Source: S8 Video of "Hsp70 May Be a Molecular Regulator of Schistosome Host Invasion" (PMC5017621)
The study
The authors treat cercariae, the free-swimming, tailed larvae of the parasite Schistosoma mansoni that infect humans through the skin, with host-derived chemicals or with compounds acting on heat shock proteins, and watch their behaviour.

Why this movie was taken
It compares nine treatments side by side. Labelled panels, left to right: top, water, DMSO (1%, solvent control), skin lipid; middle, linoleic acid (3 mM; 0.1% in the caption), geldanamycin (100 µM) and 17-DMAG (50 µM), both Hsp90 inhibitors; bottom, PES (250 µM, Hsp70 inhibitor), MKT-077 (500 µM, Hsp70 inhibitor and a rhodacyanine dye; orange panel), 115-7c (400 µM, Hsp70 activator). Light microscopy, 10× view, no fluorescent marker. The focus is on the well bottom, so animals higher in the water are out of focus or unseen. About 1,000 cercariae per well are stated for related figures. Short clips follow title cards with the time since treatment; the first card reads 00h10m (the caption says about 20 minutes) and the last clip 24h00m. No scale bar is mentioned.

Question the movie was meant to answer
Does each treatment change the cercariae's swimming, distribution at the well bottom or form over a day, and how do the treatments compare?

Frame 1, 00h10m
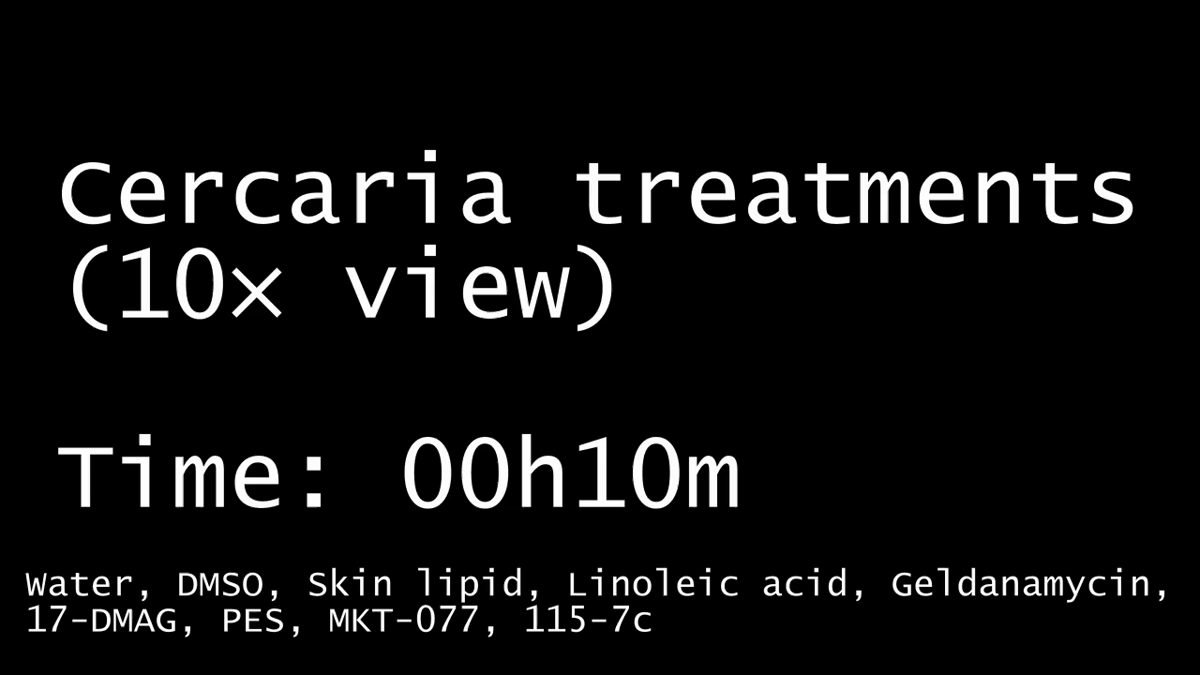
Each Schistosoma mansoni cercaria is a non-feeding larva built for one job: finding and entering human skin before its glycogen runs out, usually within about a day. Its head carries suckers and gland cells packed with proteases, and its muscular forked tail drives bursts of swimming separated by passive sinking. A glycocalyx over the tegument protects it in fresh water. In earlier work, skin fatty acids such as linoleic acid made cercariae stop swimming, creep, empty their glands and begin turning into schistosomula, a change that includes losing the tail and the glycocalyx.

The experiment asks whether chaperones influence this switch. Hsp70 and Hsp90 fold and hold client proteins, including signalling kinases and receptors, so inhibiting or activating them could alter how the larva senses lipid or runs its muscles; at these high doses, general toxicity is a rival explanation. Water and DMSO give the baseline, and skin lipid and linoleic acid give the host cue.

This frame is only a title card reading 00h10m, so it shows no larvae and their state cannot yet be judged. By that clock they have had ten minutes of exposure, probably long enough for a fast sensory response but early for energy exhaustion.

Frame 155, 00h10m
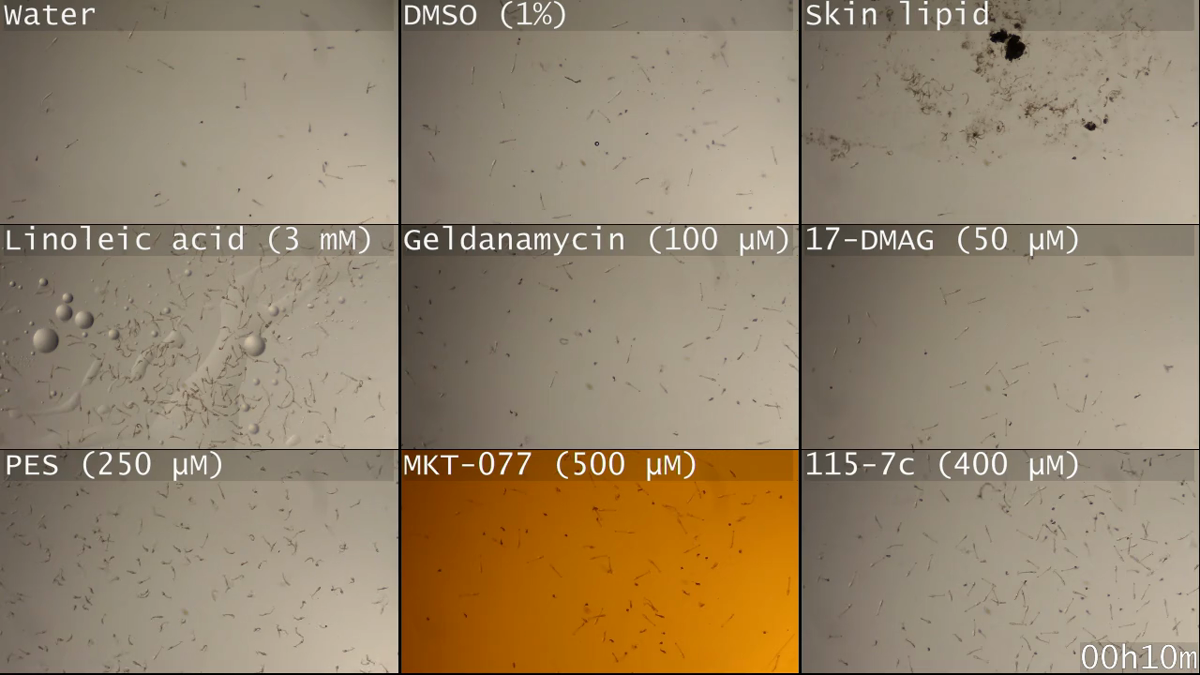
Linoleic acid has the most larvae at the well bottom after ten minutes, as expected if this skin-type fatty acid shifts cercariae from swimming to attaching and creeping. They crowd between oil droplets and films, many of them bent. At 3 mM the acid has not fully dissolved, so local doses probably vary, and trapping by oil or paralysis could also gather them. In skin lipid, tailed larvae are tangled among the clumped material, some radiating from it like tufts, so they seem to collect on the host cue here too, although the dark lipid hides how many.

Water, DMSO and 17-DMAG have only scattered larvae in focus, which fits many still swimming higher up, since cercariae are denser than water and sink when the tail rests. More lie on the bottom in PES, MKT-077 and 115-7c, spread out rather than clustered. That suggests reduced swimming without a local attractant, perhaps through impaired muscle or energy supply, but both Hsp70 inhibitors and an activator do this, so shared toxicity is plausible. Unequal loading could contribute, and one still cannot show motility or reliable tail loss.

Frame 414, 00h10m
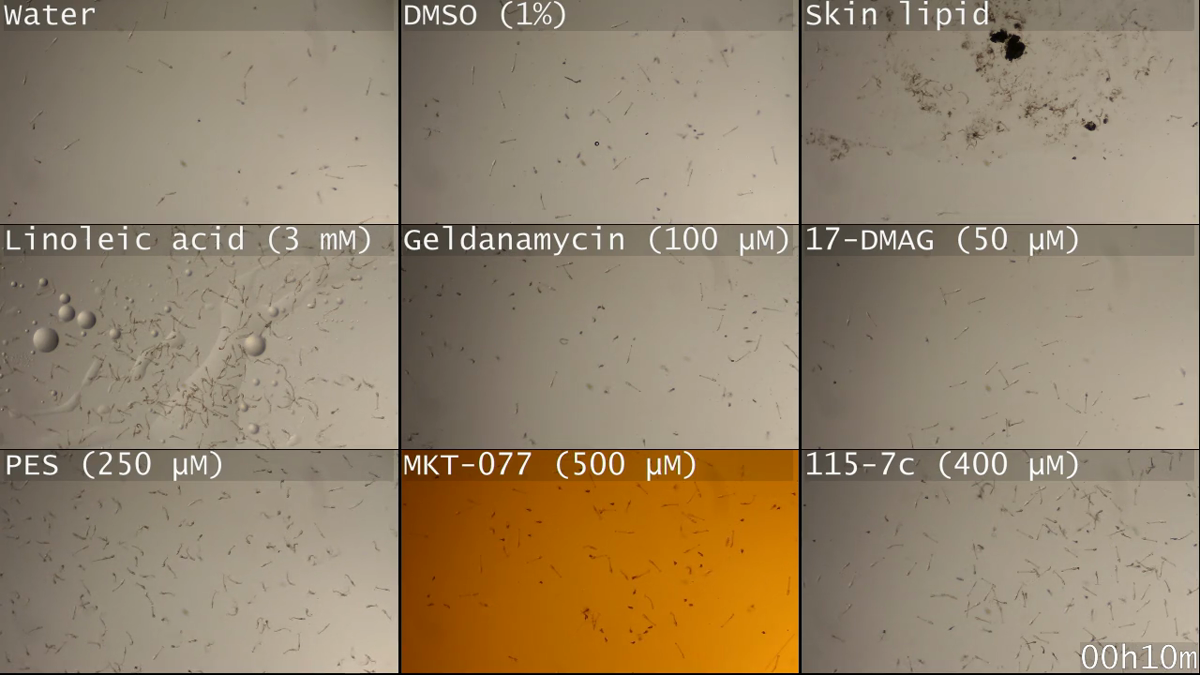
PES larvae have stopped swimming but not moving: nearly every one writhes where it lies, and none is seen travelling across the field. In water, geldanamycin, MKT-077 and 115-7c, by contrast, some larvae pass through on long corkscrew paths, the normal track of a cercaria driven by its beating tail. PES muscle is therefore excitable and still fuelled, which weakens my earlier suggestion that impaired muscle or energy supply put these larvae on the bottom. Loss of the coordination between nerve and tail muscle is a likelier cause, whether through Hsp70 or through an irritant side effect.

In linoleic acid, many larvae also bend and writhe in place among the oil films without swimming off. That rules out general paralysis and fits a switch from swimming to local crawling, though oil could still hold them.

In 115-7c, swimming, turning and resting larvae are mixed, so its well-populated bottom may reflect frequent visits or more animals rather than failed swimming. In DMSO and 17-DMAG many larvae keep their place while a few move. Cercariae normally alternate swimming with rest and can attach by their suckers, so this stillness need not be Hsp90 inhibition. Widespread tail loss is not evident.

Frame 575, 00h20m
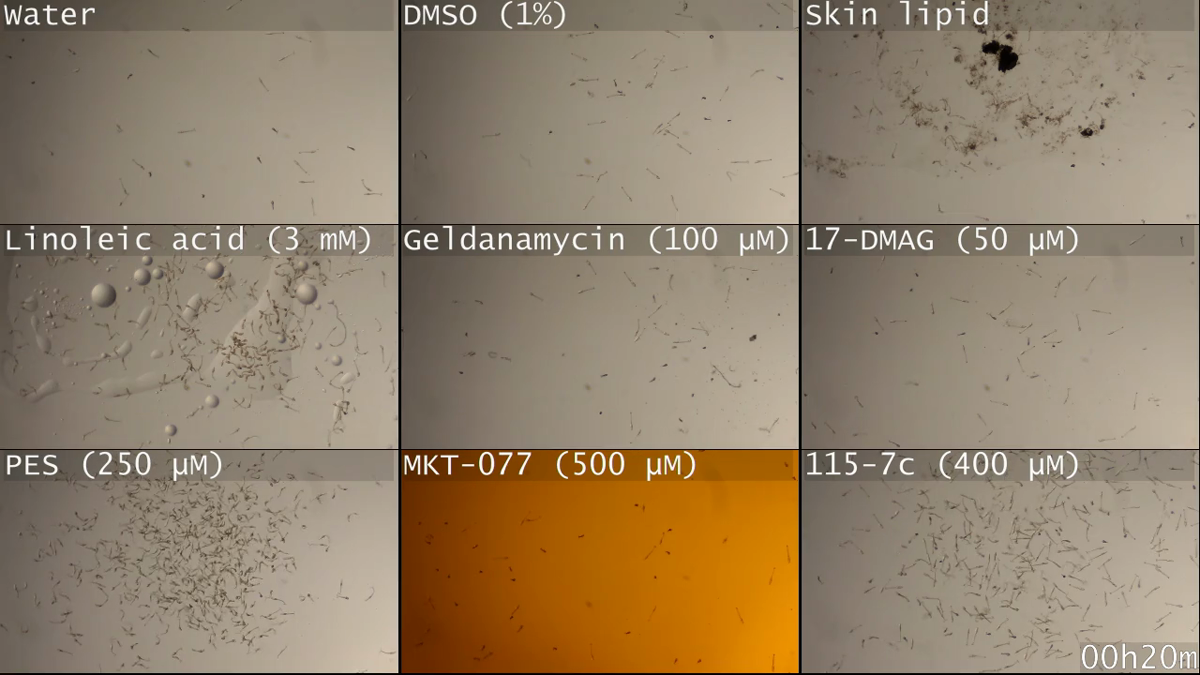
The PES larvae are now leaving the water column for the well bottom, where a dense central patch has replaced the spread-out larvae of ten minutes earlier. This renewed sinking strengthens the idea that PES stops effective swimming, probably through its effect on nerve or muscle control. Gathering in the centre may just be settling with water currents, though in other work arginine from cercarial glands attracts other cercariae.

Larvae also accumulate in 115-7c, but more loosely, and many lie straight, while PES larvae are more often bent. MKT-077 now has fewer larvae in focus, so my earlier grouping of these three compounds no longer holds.

In linoleic acid, larvae concentrate at a film that has itself changed shape, so oil movement may have helped carry them. Their bodies look dark and contracted, but most still trail a curved tail, so mass tail loss has not yet begun. The controls and both Hsp90 inhibitors stay sparse, so neither DMSO nor Hsp90 inhibition yet produces comparable settling.

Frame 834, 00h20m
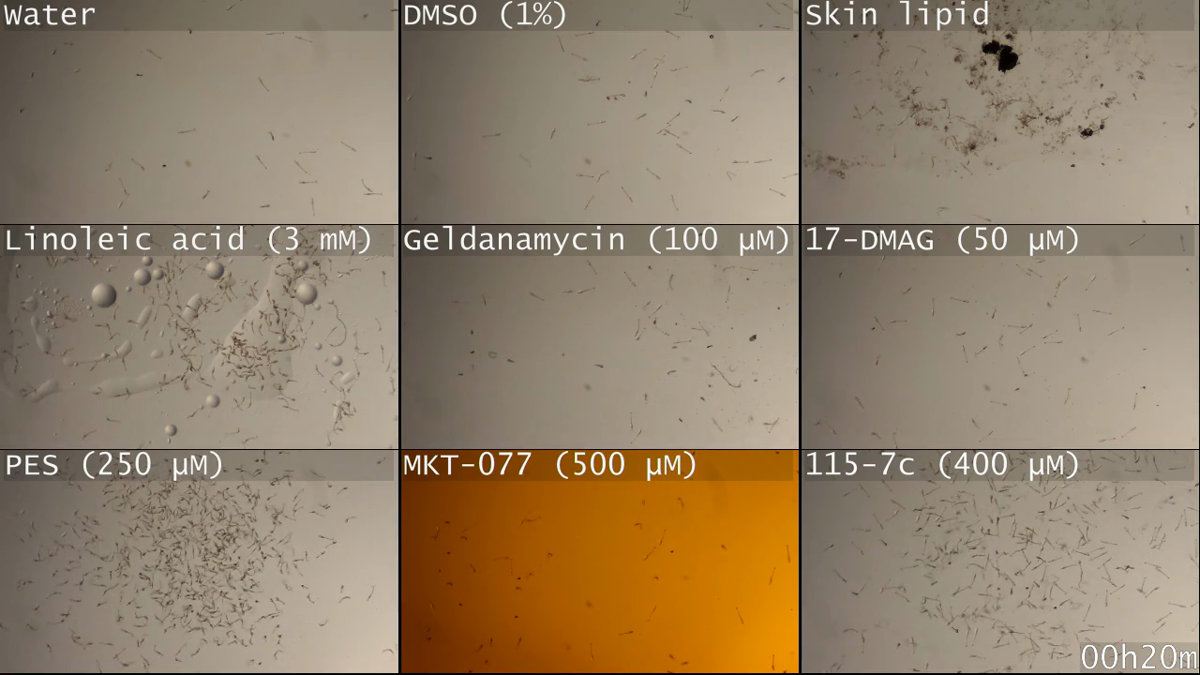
PES larvae are now the most active of any well, yet none swims clear of the bottom. Almost every body in the dense patch writhes in place, while the patch itself neither disperses nor grows clearly. So much contraction needs energy and excitable muscle, which makes lost coordination of tail thrust, perhaps with over-excited nerve or muscle, a better explanation than weakness. Some larvae could still leave and be replaced, since individuals cannot be followed in the crowd. In 115-7c, larvae also turn and shift vigorously, but they stay looser and straighter.

In linoleic acid, the larvae have gone quiet. Visible movement has fallen more than tenfold since ten minutes; those on the oil film are nearly motionless, and the remaining writhing is mostly among larvae lying off the film. The oil outline is now nearly still, so drifting oil is not what gathers them over this interval. Sucker attachment, sticking to the oil or a toxic effect of the concentrated acid could each quiet them.

In water, DMSO, both Hsp90 inhibitors and MKT-077, sparse larvae mix rest with short moves, and single swimmers cross the field on corkscrew paths, including one in geldanamycin. Tail-driven swimming is therefore intact there.

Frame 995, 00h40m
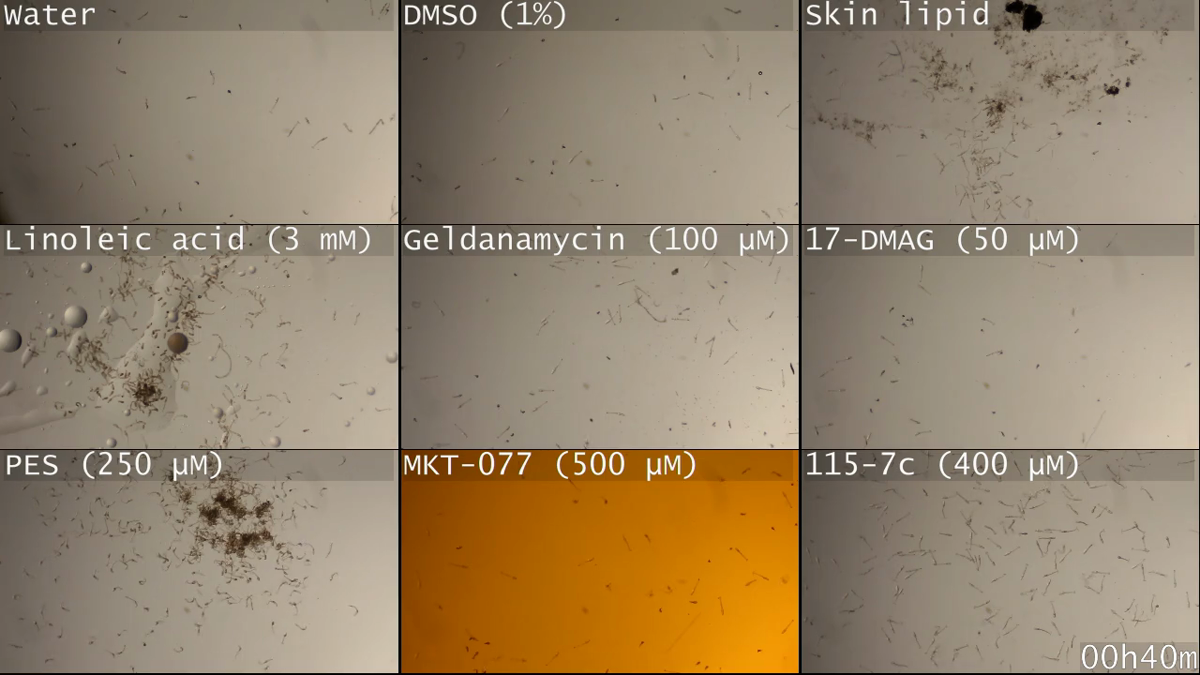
PES larvae now stick or tangle together: the broad patch of twenty minutes ago has condensed into several dark clumps, ringed by separate, strongly curved larvae. Settling alone should leave a loose carpet, so the larvae are probably also held to one another, perhaps by sticky gland secretion, an altered glycocalyx or hooked bodies. In a related schistosome, cercariae stimulated with linoleic acid stick to glass by insoluble gland products (PMC5351870), so glue of this kind is plausible. The clumping could be toxic or part of a penetration-like response; water currents may have helped bring the larvae together.

115-7c provides a useful contrast. Its larvae have spread out, remain mostly straight and form no clump, so lying on the bottom does not by itself cause aggregation.

In linoleic acid, larvae pack into a tight knot on the oil film, where attraction, adhesion and oil movement could all contribute. Around the knot several bodies on the film look short and bare, so tail loss has probably begun here, although other larvae still trail tails. In skin lipid, larvae lie among and beside the lipid clumps, most of them still tailed, consistent with attachment to a host cue. Controls, both Hsp90 inhibitors and MKT-077 remain sparse and unclumped.

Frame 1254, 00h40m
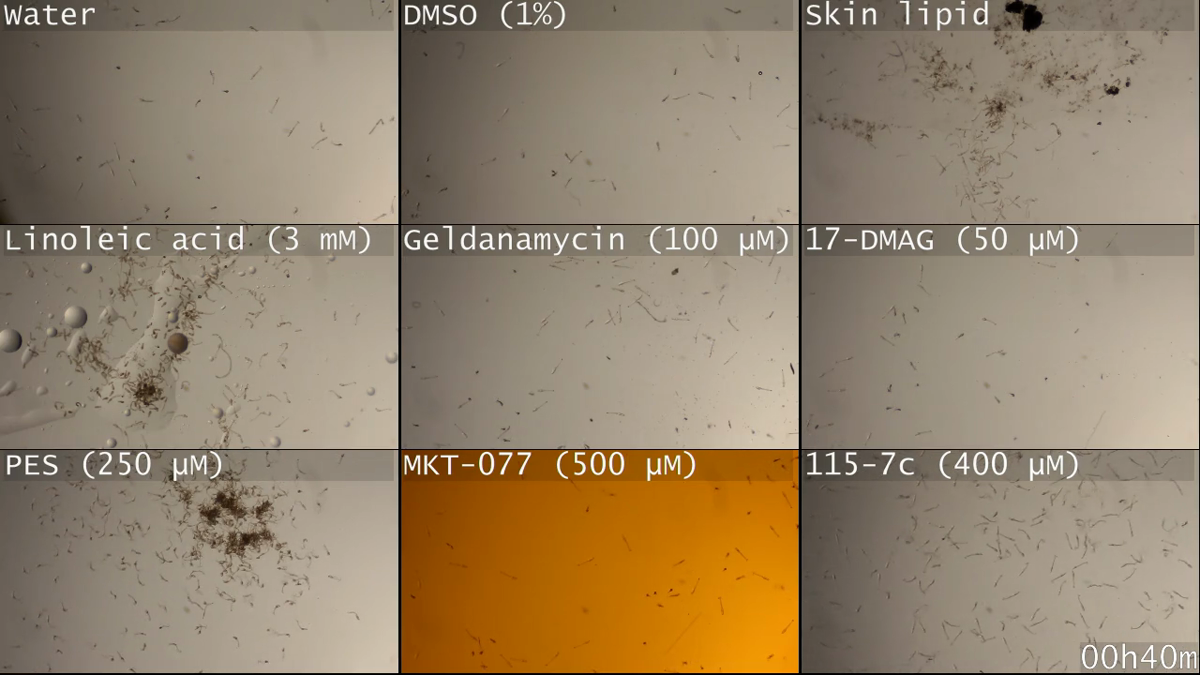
The PES clumps behave as stable aggregates: they keep nearly the same outline through this clip while loose larvae around them still writhe. Clumping therefore must be slow, building up over minutes, and the attachment between larvae outlasts their individual movements. Active muscle at the edge argues against a heap of dead animals, though larvae deep inside cannot be judged. Movement in the well is less than it was at twenty minutes, partly because so many larvae are now bound up.

In 115-7c, larvae repeatedly turn and shift but remain spread out and mostly straight, so contact between moving neighbours is not enough to make them stick.

In 17-DMAG, several larvae turn and make short runs while others nearby hold their places, so Hsp90 inhibition has not stopped movement by this time. Geldanamycin larvae mostly rest, as many do in water and DMSO.

Linoleic acid larvae are now almost motionless, both in the knot and on the still oil film, where at ten minutes they writhed. That is a deeper quiet than the resting seen in water. It may be attachment before transformation, but trapping or acid damage would look the same. Skin lipid larvae stay among the clumps, and some still bend.

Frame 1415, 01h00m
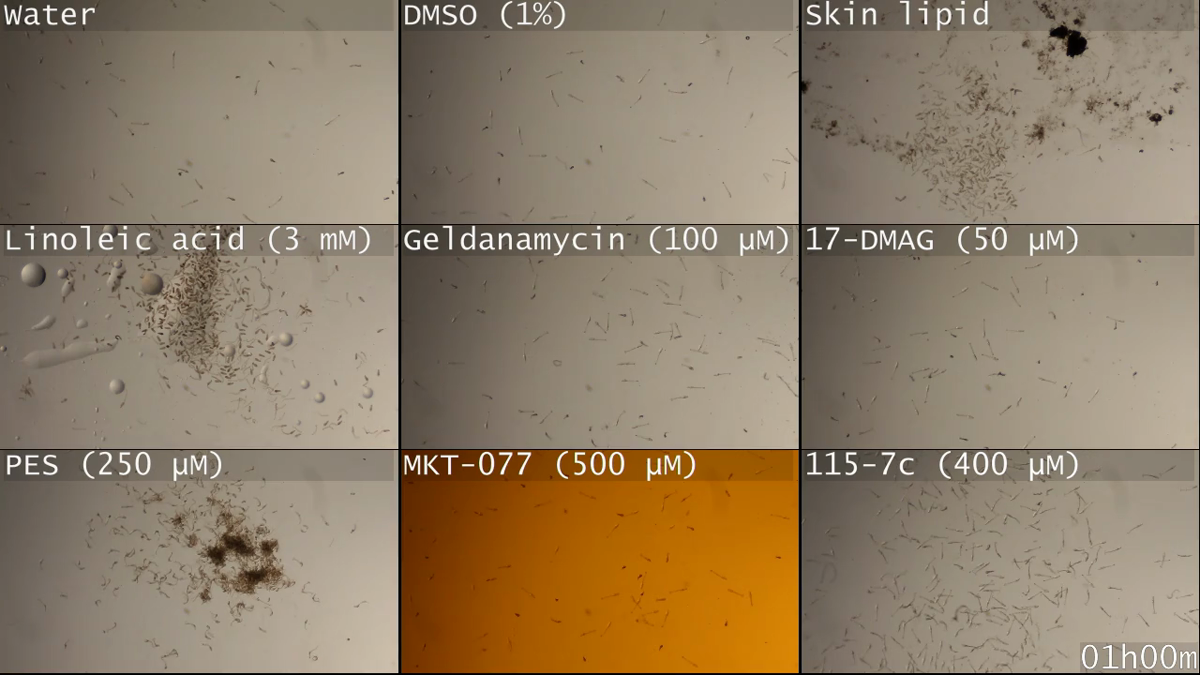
Tail loss is now widespread in linoleic acid, a clear step of transformation. The tight knot has given way to a broad patch of short, dark, separate bodies, with thin, pale, curved strands among them and around the edge, as expected of heads and detached tails. Losing the tail gives up swimming for creeping, and would also free tangled larvae, which may be why the knot opened. In other work, fatty acids act through calcium and protein kinase C to trigger gland emptying, and tail loss accompanies this switch; damage from the high acid dose could also detach tails.

Skin lipid larvae follow the same course. Many were still tailed twenty minutes ago, and now a patch of mostly short bodies lies beside the lipid clumps with thin strands scattered through it, so a comparable response is likely.

PES clumps persist as dense aggregates ringed by curved larvae that mostly still have tails, unlike these separated bodies, so at this time aggregation and tail loss are different responses. 115-7c larvae remain crowded but long and straight, evidently still tailed. Controls, Hsp90 inhibitors and MKT-077 show no comparable change.

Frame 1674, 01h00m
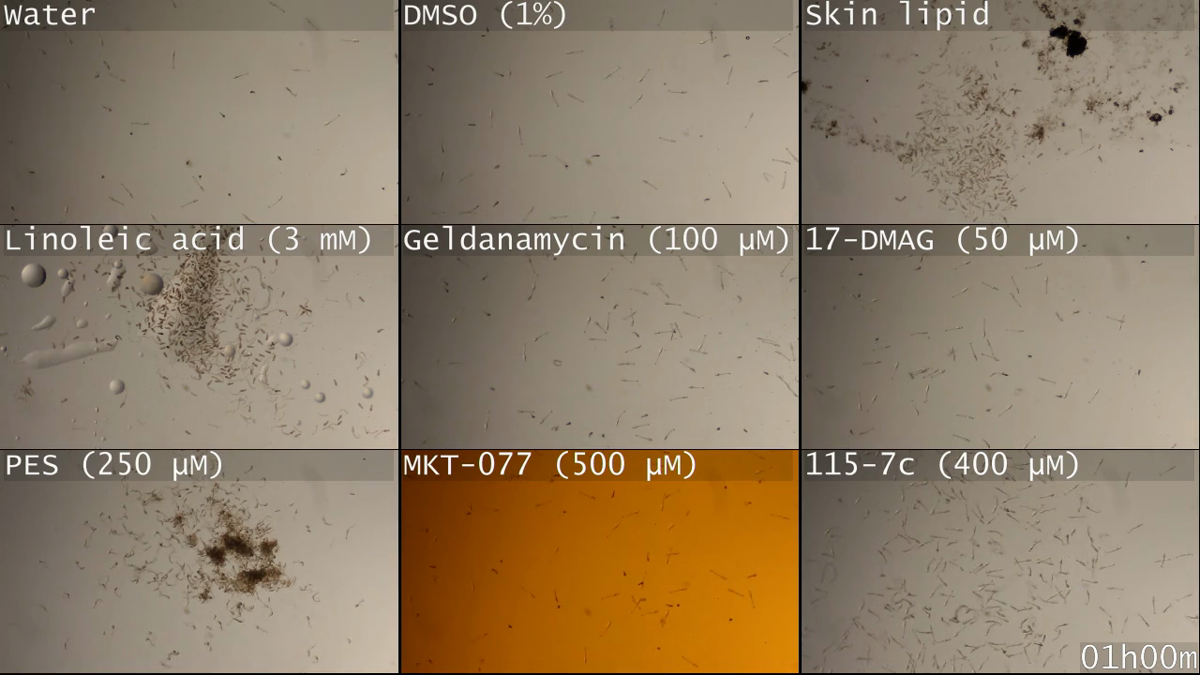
Cercariae in 17-DMAG can still move an hour into Hsp90 inhibition. Many long larvae rest in fixed positions, but several short, dark ones vanish or turn up elsewhere within the clip, and faint, out-of-focus bodies appear among them. Such larvae are probably tailed animals seen end-on or passing just above the bottom, so a short outline alone should not be read as tail loss here. Water shows a similar mix of resting and departing larvae, as expected of intermittent swimming.

115-7c larvae also keep turning and exchanging places, some becoming blurred as if lifting off, while the crowd stays loose and mostly straight. Their muscles are clearly working, so the crowd is probably renewed by repeated landings.

Linoleic acid bodies show no visible movement, and in skin lipid only a few larvae at the patch edge still stir. Both fit bodies that have given up swimming, but fully transformed larvae would be expected to creep or stretch, so this quiet could also mean trapping or damage. PES clumps keep their outline while the loose larvae around them still writhe, so adhesion outlasts the movements of the larvae nearby.

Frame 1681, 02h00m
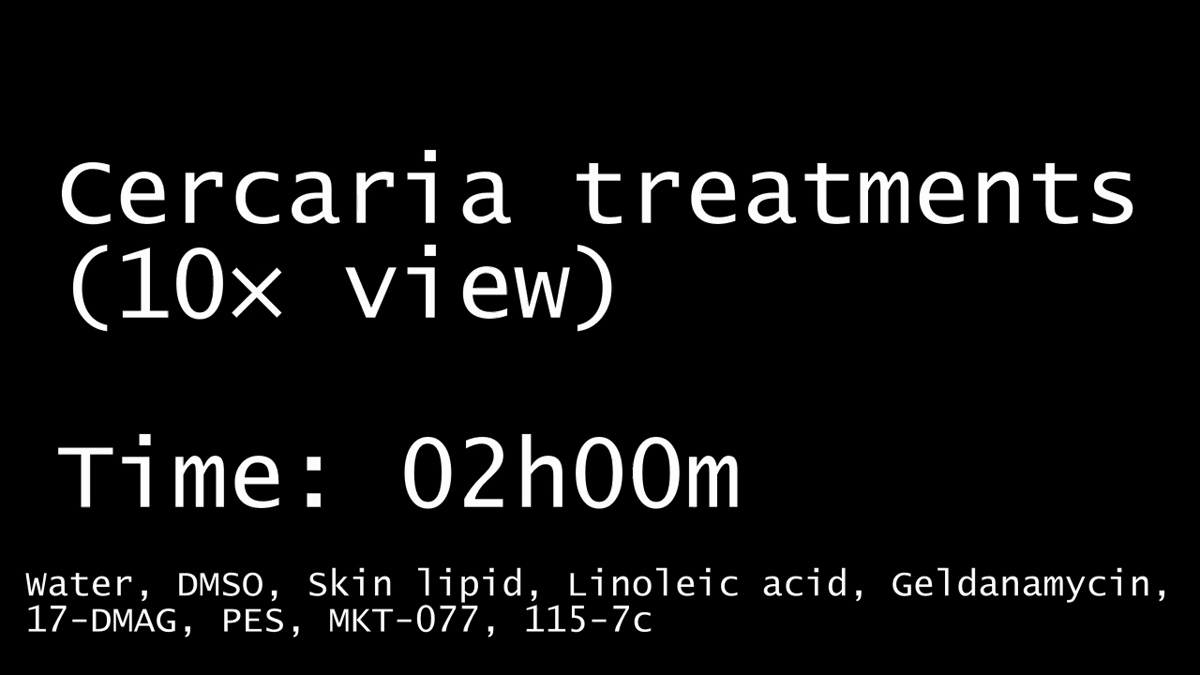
The larvae's state at two hours cannot be judged yet, because this frame is only a title card and the hour since the last clip was not shown. The gap matters biologically, since an hour is long enough for slower processes than a sensory response. Chaperone inhibition could begin to deplete unstable client proteins, and larvae that have shed their tails could go on remodelling their surface.

The last clip leaves three states to follow: tailless bodies with loose tails in linoleic acid, and probably in skin lipid; adherent clumps in PES; and tailed larvae in the remaining wells, crowded only in 115-7c. If tail loss now appears in PES, its clumping may be an early step of transformation or damage. Energy exhaustion should still be limited, as cercariae in water usually last many hours.

